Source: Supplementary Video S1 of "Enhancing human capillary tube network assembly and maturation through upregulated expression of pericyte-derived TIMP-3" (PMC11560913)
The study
The authors culture human umbilical vein endothelial cells (ECs), alone or with human brain pericytes, in 3D type I collagen gels in serum-free medium with defined growth factors. The pericytes carry a transgene for the metalloproteinase inhibitor TIMP-3 that is switched on by doxycycline. They test what this does to tube networks.

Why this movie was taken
It is the control with ECs only, no pericytes and no doxycycline, to be compared with ECs plus doxycycline and with co-cultures. Single panel, transmitted light, 10x objective, no fluorescent marker. Imaged from 72 to 120 h of culture, one image every 15 min. The clock starts at zero and seems to restart after 24 h, so the final 21:15 is probably about 45 h. Scale bar 100 µm.

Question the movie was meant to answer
How do EC structures in the gel behave over this period without pericytes or doxycycline, in shape, width and branching?

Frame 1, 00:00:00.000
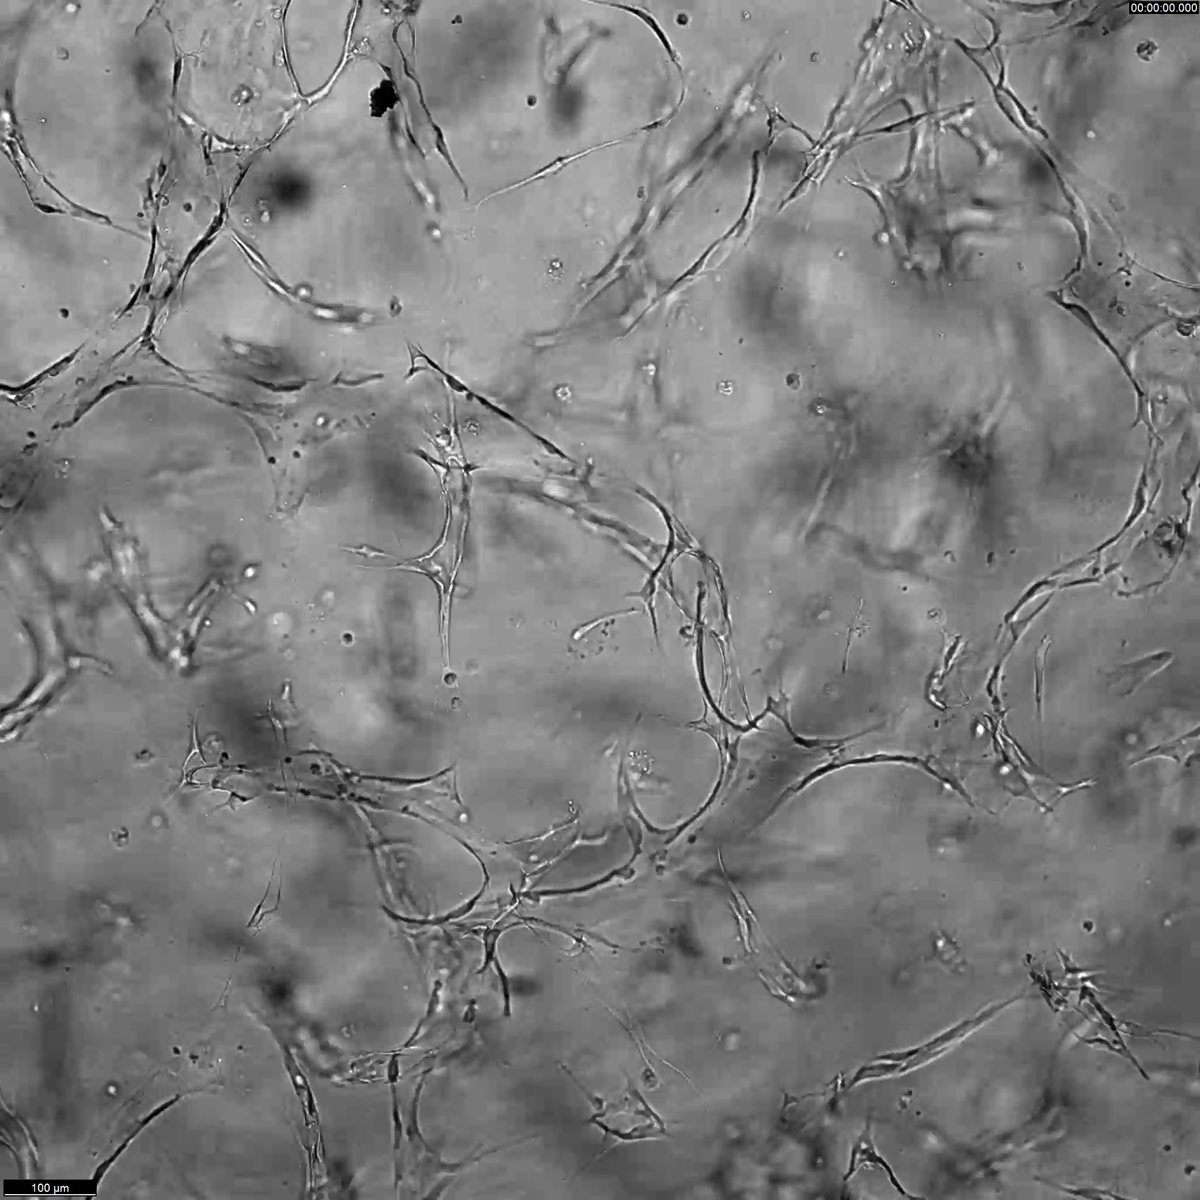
Human endothelial cells, alone in a collagen I gel, have already assembled into a branched network by about day 3. In work on this kind of culture, ECs driven by defined growth factors form lumens by fusing intracellular vacuoles, while the membrane metalloproteinase MT1-MMP cuts the collagen around them. The lumens therefore sit in tunnels carved through the matrix, which later sprouts and migrating cells can reuse. Pericytes normally restrain widening, help deposit basement membrane and supply TIMP-3, which blocks MT1-MMP. This culture lacks that brake, so it tests what ECs do with unchecked proteolysis.

Contrast comes only from refraction at cell and matrix edges. Many segments show two thin walls flanking a clear interior, probably lumens bounded by flattened ECs. Calibre is uneven: some tubes are roughly 20–30 µm across, while at several junctions, as in the close-up, the walls diverge around broad, smooth-sided spaces more than twice that width. Other cords end in tapered, forked processes, which look like invading sprout tips, and short pieces appear isolated, though they may connect outside the focal plane. Scattered round bodies are probably dead or unincorporated cells. One frame cannot show whether the tubes are still widening, branching or retracting.

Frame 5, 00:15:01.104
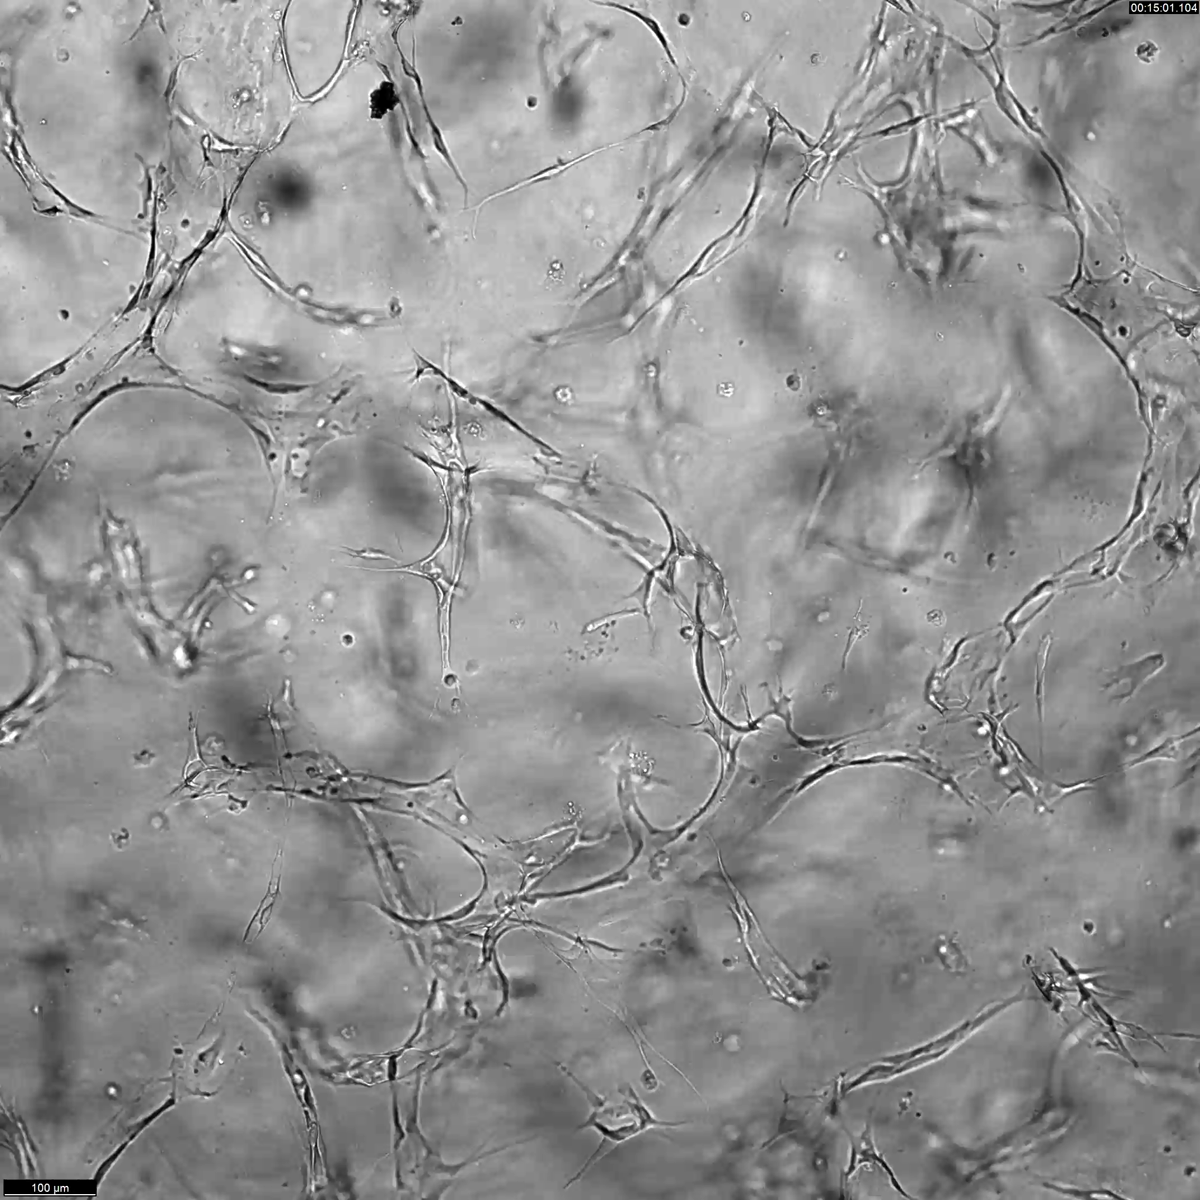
The ECs are actively remodelling their ends and free edges within 15 minutes, while the main network keeps its layout. Debris and round bodies stay in place, so these are mostly cell movements rather than gel drift, although focus shifts slightly. In the close-up, a straight cord pulls its lower end back by about 25–30 µm, and a nearby short sprout draws in its blunt tip and becomes thinner and forked. Probably actomyosin contraction is retracting weakly anchored processes while new ones probe the collagen.

Under the arched tube at left, the web-like EC extension reorganises and small clear compartments appear near its narrow end. A separate cell near the bottom changes from a flat-sided shape to a star with radiating processes around a clear centre. These spaces could be vacuoles or early lumens, but folds in the cell would look similar. The large tubes show no clear widening yet.

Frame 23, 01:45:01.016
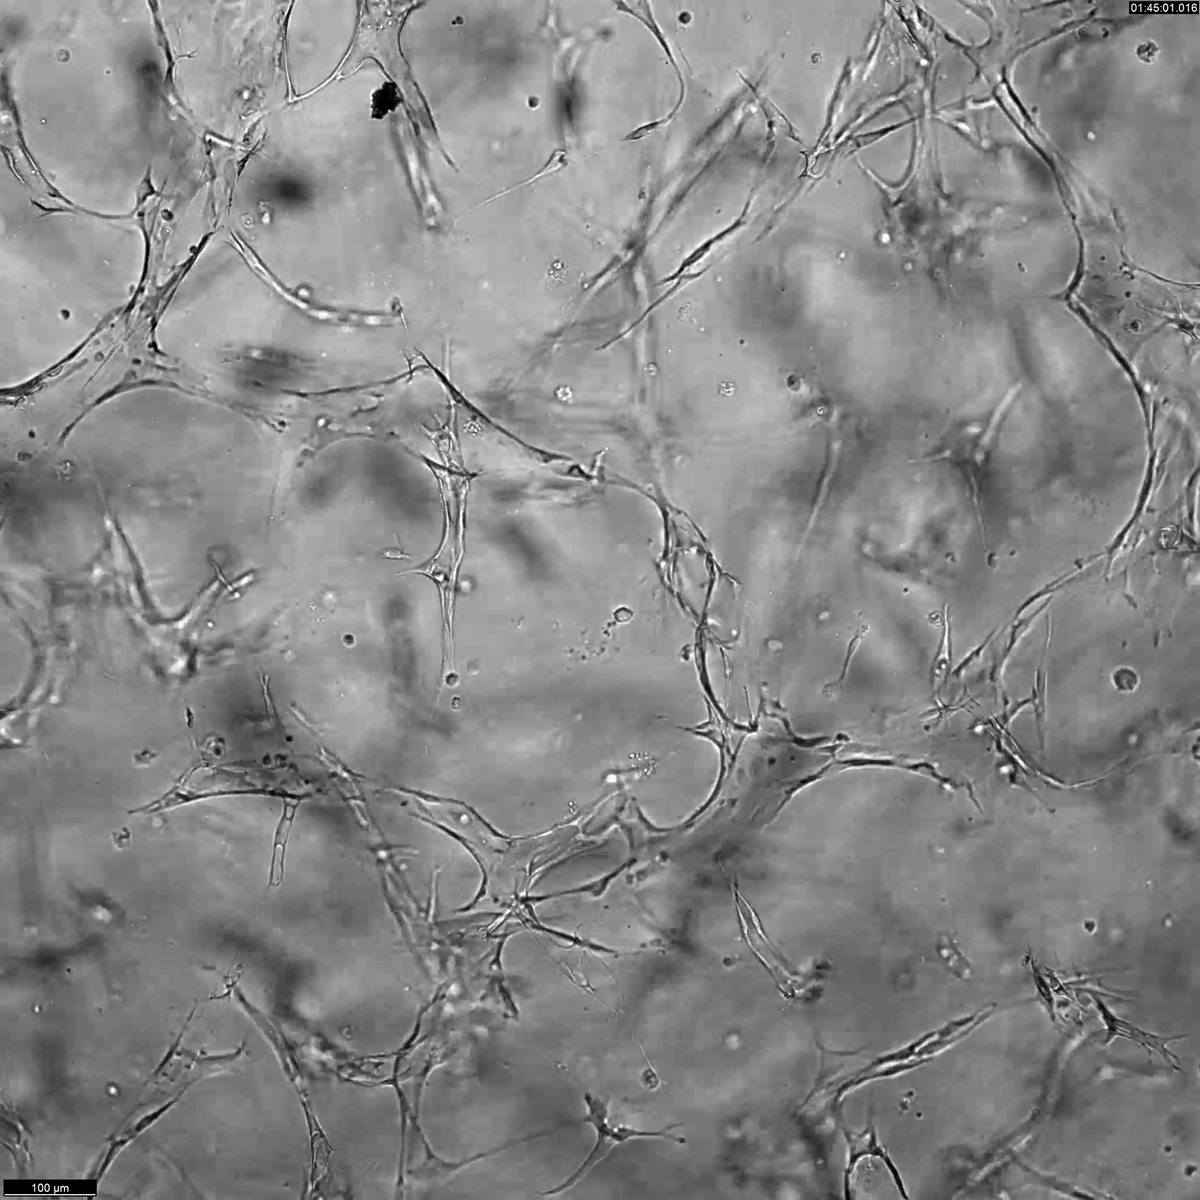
The endothelial network is rewiring, gaining and losing links at the same time, as expected if adhesions and matrix tunnels are being remade without pericyte stabilisation. The web beneath the arched tube at left spreads sideways over the 90 minutes and appears to meet the neighbouring cord, forming a broad, concave-edged bridge. Probably protrusion along the collagen makes the contact and actomyosin tension then bows its edge.

Elsewhere, links fail. A thin cord near the top parts into two separate tips, and the upright cord's side branch thins to a stub with a detached fragment. The rounded tube end at right becomes spiky strands, suggesting lumen collapse or cells pulling apart, though a focal shift could contribute. Calibre therefore changes locally, without general widening.

One isolated cell at far right rounds into a sphere, through detachment, death or division. The bottom star cell has lost its clear centre, so that space was not a stable lumen.

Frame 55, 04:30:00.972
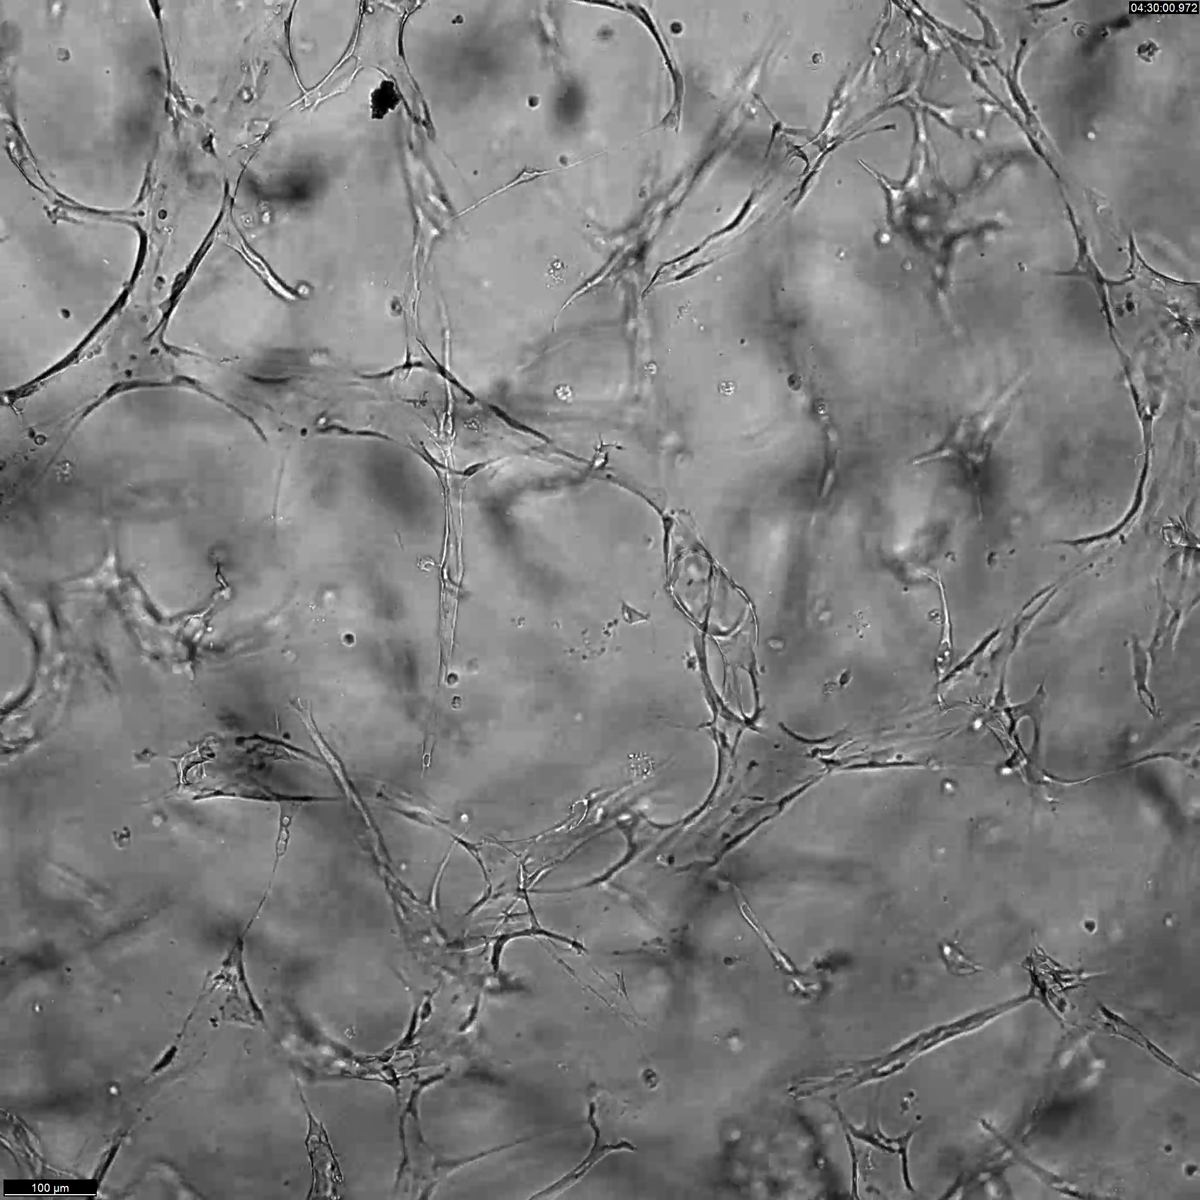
The endothelial network keeps rebuilding its connections, with invasion and retraction running side by side. Beside the upper-left junction, a curved blunt branch withdraws by roughly 100 µm, mostly in the first half of the interval, and then stalls. A released tip adhesion followed by actomyosin shortening would explain this fast start and stop. Nearby, the blunt tube below the dark particle and the junction beneath it send out processes that meet late, making a thin bridge. The stub under the lower-left arch likewise links by a fine thread to the cells below. These cells may be following stiff collagen or old matrix tunnels.

Calibre now increases locally: the upper-left junction clears internal strands and its walls bow apart, while the central braided cord opens into oval compartments. Lumen expansion with MT1-MMP cutting collagen is plausible, but separating strands would look similar. Other segments stay narrow, so network-wide widening is still not evident.

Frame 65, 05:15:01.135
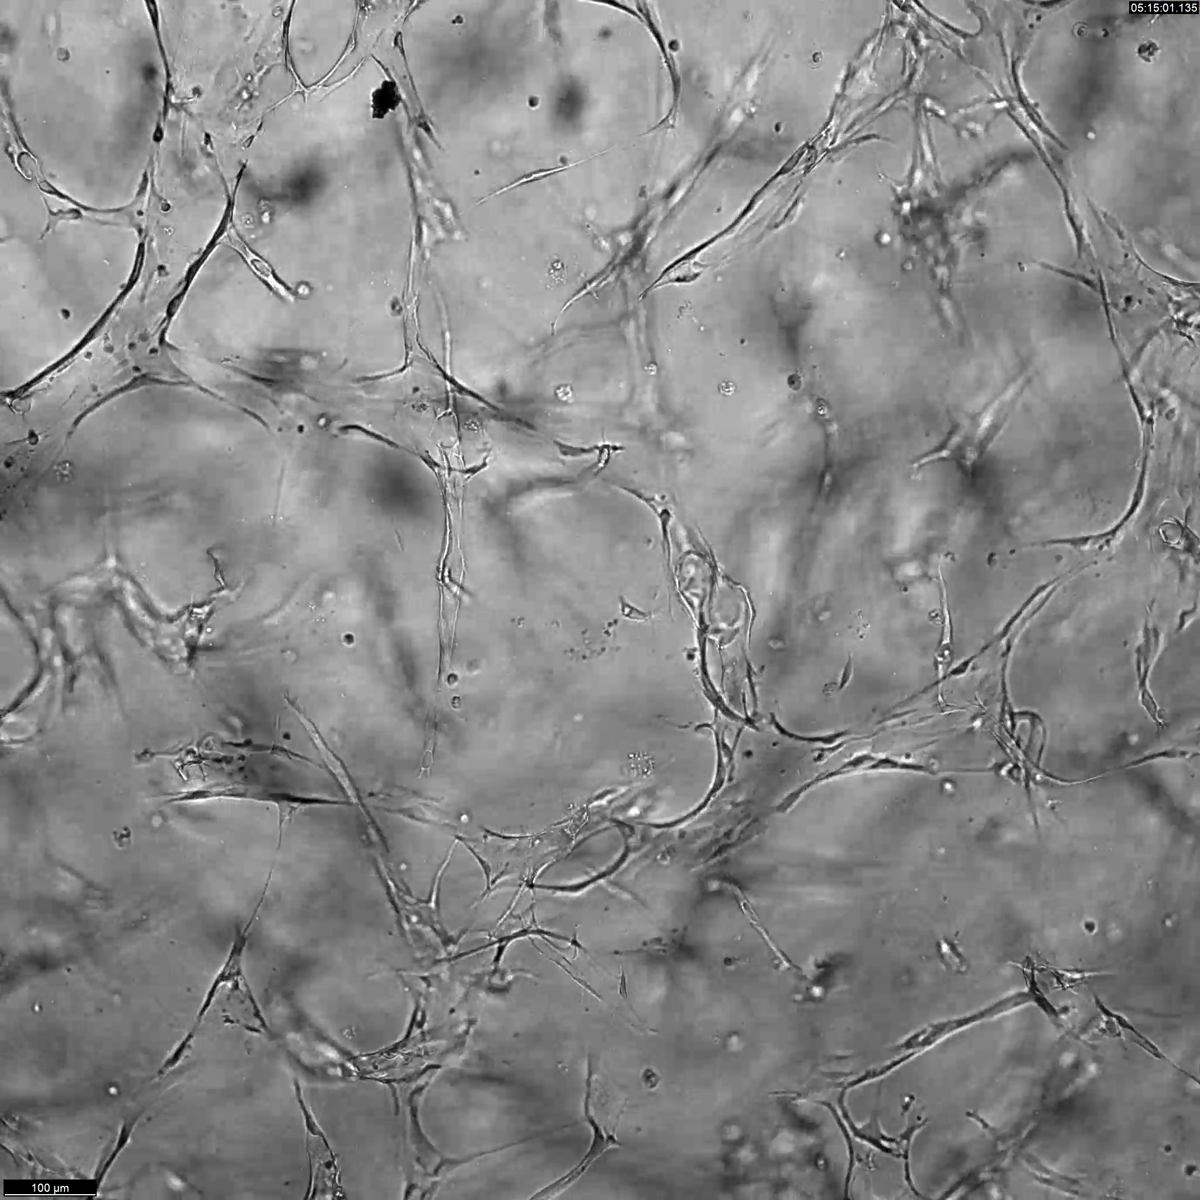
The ECs keep exchanging links, and the newest are not equally secure. The thin bridge that grew from both sides below the dark particle holds throughout the interval. By contrast, a slender cord whose tip had also reached that tube, from the upper right, lets go at its tube end by about 05:00; its cell stays attached on the far side as a straight spindle. Probably its adhesion to the tube failed under actomyosin tension before firm junctions or matrix could anchor it. The split cord below the upper-right junction now runs as one continuous strand, while the fine thread under the lower-left arch persists but loses its swollen segment, perhaps as cytoplasm moves along it.

The central braided cord narrows and its oval compartments shrink, which weakens my earlier suggestion of lumen expansion there and favours shifting strands. Just below it, the edges toward the right-hand tube smooth into a broad funnel, consistent with cells spreading under tension. The stalled upper-left stub gains a clear oval, possibly a vacuole or merely a nucleus-containing bulge. The upper-left junction stays wide without clearly growing.

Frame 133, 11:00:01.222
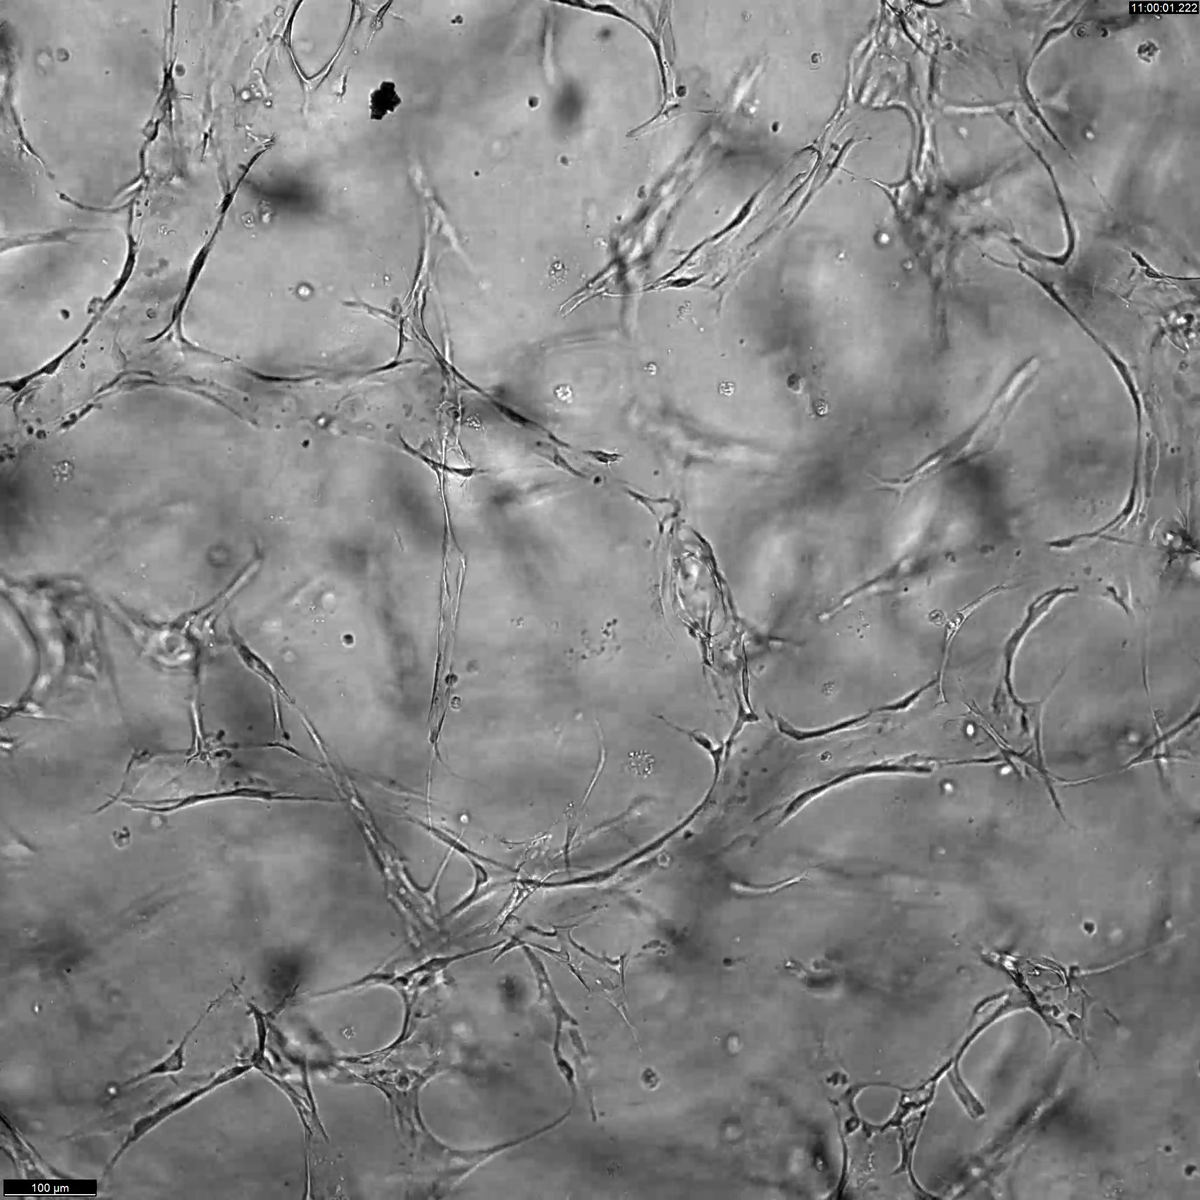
The endothelial network is consolidating: weak side processes are absorbed, some links join larger structures, and two trunks widen. The upper-left stub shortens through mid-interval and merges into its parent wall, its clear oval vanishing, so it did not become a lasting lumen. The spindle that had let go of the blunt tube draws back too. Between about 06:45 and 07:45 that tube frees its upper end beside the dark particle and pulls roughly 100 µm down onto the bridge below, which has held and now sends out fine side processes. Probably actomyosin pulls in the cells once an anchor fails, while the firmer junction keeps its grip.

Between the two junctions in the close-up, broken edges become two nearly continuous walls, briefly joined below at mid-interval, around a corridor about 45 µm wide at its narrow left part. ECs probably aligned along an existing matrix tunnel there. The right-hand tube, however, opens from about 40 to 55 µm and the upper-left junction from about 57 to 71 µm, so the facing walls are moving apart.

At lower left, the fine thread is lost, but the diagonal cord joins the web above and a second strand drops from it. The small loop below the central cord opens into one smooth arc, suggesting tension-driven merging. At lower right, ECs enclose a round opening, which could be a lumen or simply a gel-filled mesh.

